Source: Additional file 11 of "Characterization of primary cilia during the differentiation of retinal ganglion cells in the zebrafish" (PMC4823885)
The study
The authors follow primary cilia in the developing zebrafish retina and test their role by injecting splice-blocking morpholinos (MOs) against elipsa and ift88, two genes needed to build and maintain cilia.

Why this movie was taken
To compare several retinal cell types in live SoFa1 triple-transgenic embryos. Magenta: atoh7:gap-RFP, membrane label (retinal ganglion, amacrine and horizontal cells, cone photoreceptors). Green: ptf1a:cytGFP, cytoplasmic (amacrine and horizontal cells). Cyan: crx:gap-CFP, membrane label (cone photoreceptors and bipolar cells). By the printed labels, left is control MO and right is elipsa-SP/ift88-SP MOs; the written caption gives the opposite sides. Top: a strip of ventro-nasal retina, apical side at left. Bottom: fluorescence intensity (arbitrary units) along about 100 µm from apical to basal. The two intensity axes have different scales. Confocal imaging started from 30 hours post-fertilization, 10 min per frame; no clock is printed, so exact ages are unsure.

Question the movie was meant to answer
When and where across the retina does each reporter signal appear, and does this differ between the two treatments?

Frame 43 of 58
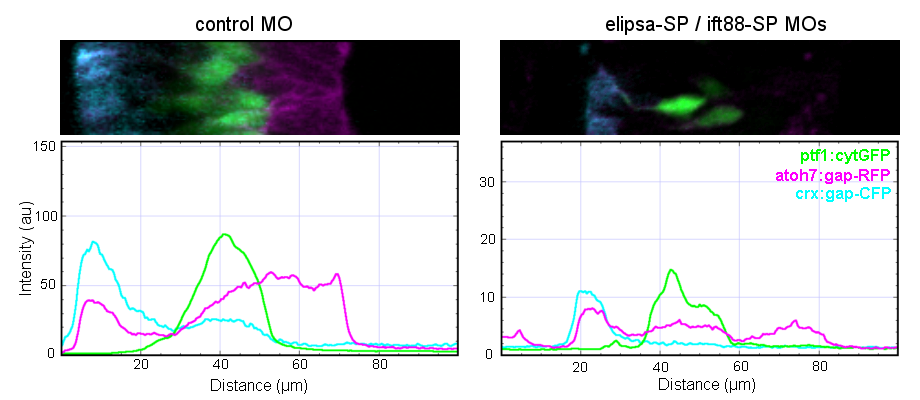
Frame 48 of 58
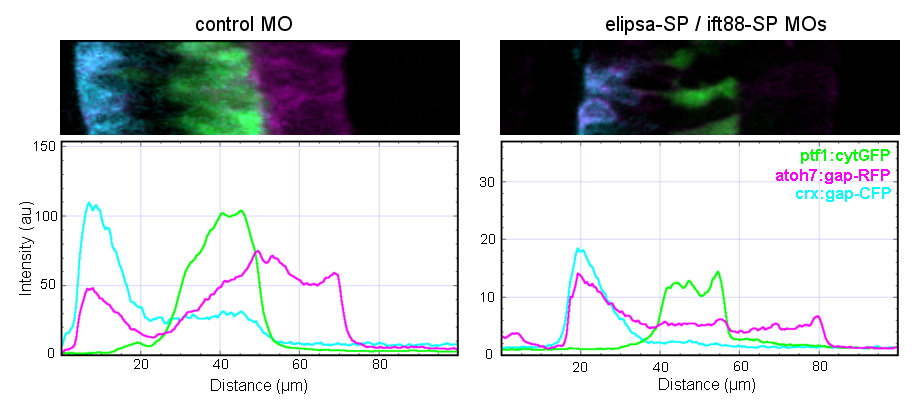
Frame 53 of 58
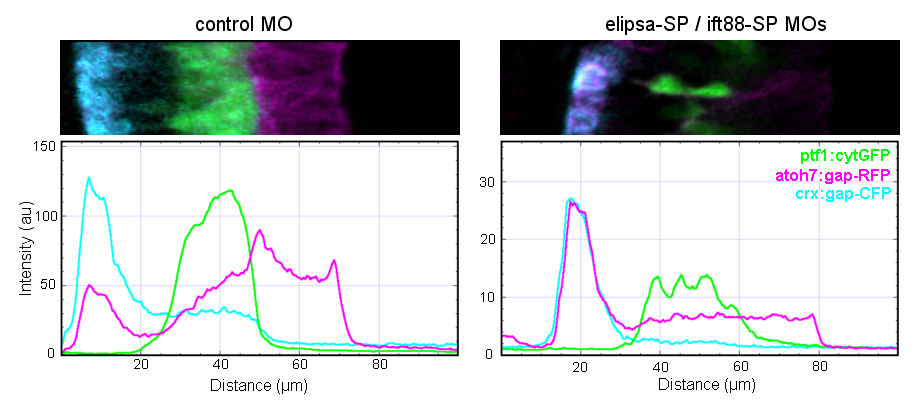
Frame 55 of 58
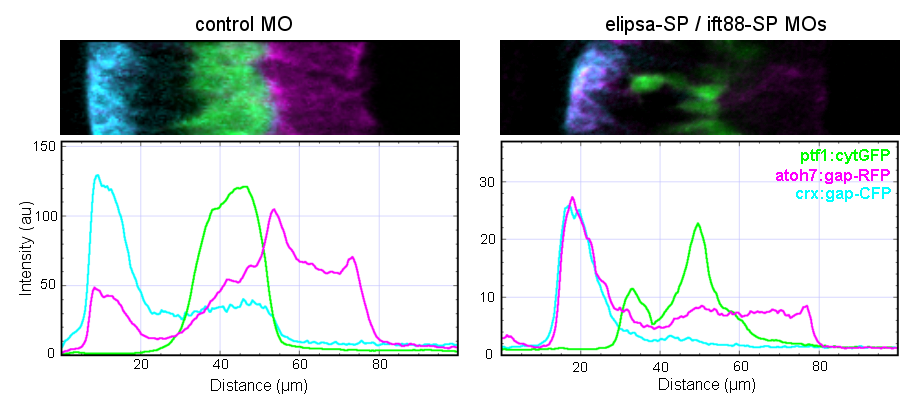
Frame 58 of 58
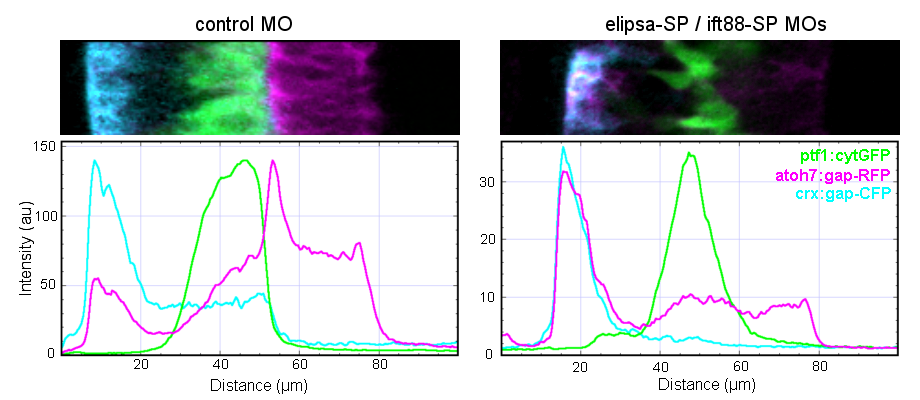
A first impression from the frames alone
The apical-to-basal balance of the atoh7 lineage is inverted in the labelled morphant. Seen: by frame 58 morphant atoh7 is about 32 in presumptive cones and 8-10 across the basal half. In the control it is about 55 apically, 70-80 in the ganglion cell band and 140 at its apical border. When the control's cones were first rising (frames 28-33) its basal band already exceeded its apical one. The ratio is within one channel and one retina, so global gain cannot create it. Established: ganglion cells are normally born first. Inference: a uniform delay does not fit; fewer ganglion cells, weaker atoh7 expression in them, later ganglion cell maturation, cell loss, or diversion of atoh7 cells toward cones could. Depth-dependent light loss or a locally immature patch remain possible.

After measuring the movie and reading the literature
Cilia-depleted fish retina favours cone over ganglion-cell signal
In the one cilia-depleted retina filmed, the atoh7 reporter ends up brightest in the outer, cone layer instead of the inner, ganglion-cell layer; this is real in that strip, but the authors already measured the underlying shift in 19 treated versus 20 control embryos and reported it as a preferential delay or reduction of ganglion cells.

Ganglion cells are normally the first neurons born in the fish retina, and their atoh7 reporter dominates its inner (basal) side. The first reader saw the reverse in the retina labelled as cilia-depleted.

First, what speaks against a broad claim. There is one filmed retina per treatment. Neither of two chimaeric morphant-host movies shows the inversion (0 of 2), although wild-type clones and projections make them a weak test. The paper's own morphant example is not inverted (by eye). No cells were counted or followed, and depth correction, mutants and rescue cannot be tested here.

Within this strip the observation holds. The morphant cone peak exceeds the ganglion-band mean in 18 of 18 frames (41-58), the control's in 1 of 39 (20-58). At the last frame the ratios are 4.4 and 0.62. Three of four definitions put the morphant above 1 throughout; by area it is above 1 in only 14 of 18 frames, yet always above the control's maximum. All six sub-strips agree, red saturation is negligible, and removing the largest plausible cyan bleed-through leaves 2.8 if detector settings matched. Shifting the control clock does not reproduce this profile.

The reader's interpretation, that uniform delay does not fit, suits this strip, but it lists nearly every cause. The source paper narrows it. It cites this movie, says morphant ganglion-cell signal is flatter and later, and measures this balance in 20 control and 19 morphant embryos: photoreceptor share up, ganglion share down, amacrine unchanged. Antibody zn8 shows the ganglion layer nearly absent at 48 hours (n = 21 each) and about half of control at 60 (n = 9 and 10), a partial recovery. Mitoses fall at 36 hours and cell death rises at 48. Delay plus reduced production, hitting ganglion cells hardest, is the best account; it is inferred. Diversion to cones is also suggested by the authors but untested: one share rises when another falls.

This strip is an extreme case. Its ganglion share (36 %) sits at the published morphant median, while its photoreceptor share (43 %) is near the top of the 19. The general finding is a shift with overlapping distributions, not an inversion.

The nearest other work opened is mouse Math5 loss, which converts the lineage towards cones and other types. Nothing of substance is left as new: the effect is real here, and already published with statistics. Whether any cell switches fate needs tracking and counts in mutants.

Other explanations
1. Fate diversion of atoh7 cells from RGC to cone (about 20 %, can coexist). For: PR share rises; authors suggest altered fate decisions; mouse Math5 loss converts its lineage. Against: one share must rise when another falls; cone RFP itself is below control (31 vs 49, if settings are comparable); RGC layer partly recovers. Not tracked.
2. Weaker or later reporter in RGCs present in number (about 20 % as contributor). For: faint RFP spans the basal band. Against: independent zn8 deficit.
3. Cell death (about 30 % as contributor). For: more caspase-3 at 48 hpf. Against: no change at 36 hpf; not shown to be RGC-specific.
4. Locally immature or patchy strip enlarging the effect (about 60 % as contributor to size). For: Fig. 11a example not inverted; PR share 43 % here would be near the top of 19 morphants (median about 28, highest about 49) though RGC share 36 % is at their median; zn8+ tissue at 48 hpf is a small ventral patch. Against as sole cause: the cohort result.
5. Light loss with depth (about 5 %; not testable directly). A lateral line in a 10 µm slab makes it unlikely; zn8 agrees.
6. Gain, saturation or bleed-through as sole cause (under 5 %): checks.
7. Panels swapped, as the caption says (about 3 %): Fig. 11a assigns the dim, sparse profile to morphants.

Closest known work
PMC4823885 (source, opened): same movie, same channel balance, cohort-tested. Left as new: only the description of this one strip's peak order, which the paper's own example does not share.
PMC2994854 (opened in part): mouse Math5 (atoh7) null; lineage cells shift from RGCs to cones and other types; same direction, different cause, real lineage tracing.
PMC3510048 (abstract opening only): zebrafish rb1, late cell-cycle exit of early RGCs and transient deficit.
PMC2958845 (abstract opening only): zebrafish shh mutant, apoptosis and impaired exit and differentiation.
PMC8917222 (abstract opening only): zebrafish bbs1, retinal development unaffected.

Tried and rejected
Rejected as sole cause: display stretch and RFP saturation, CFP bleed-through, one bright cell (6/6 sub-strips), one choice of ratio (four definitions; the area one is weaker, 14/18), whole-retina time shift (control frames 20-58; one embryo each), swapped panels (Fig. 11a). The first digitising had a legend-mask fault in morphant CFP beyond about 74 µm; later calls avoid that region. Morphant frames before 41 give no usable cone peak. Chimaera boxes are crude; they fail to repeat the inversion and are reported as such.

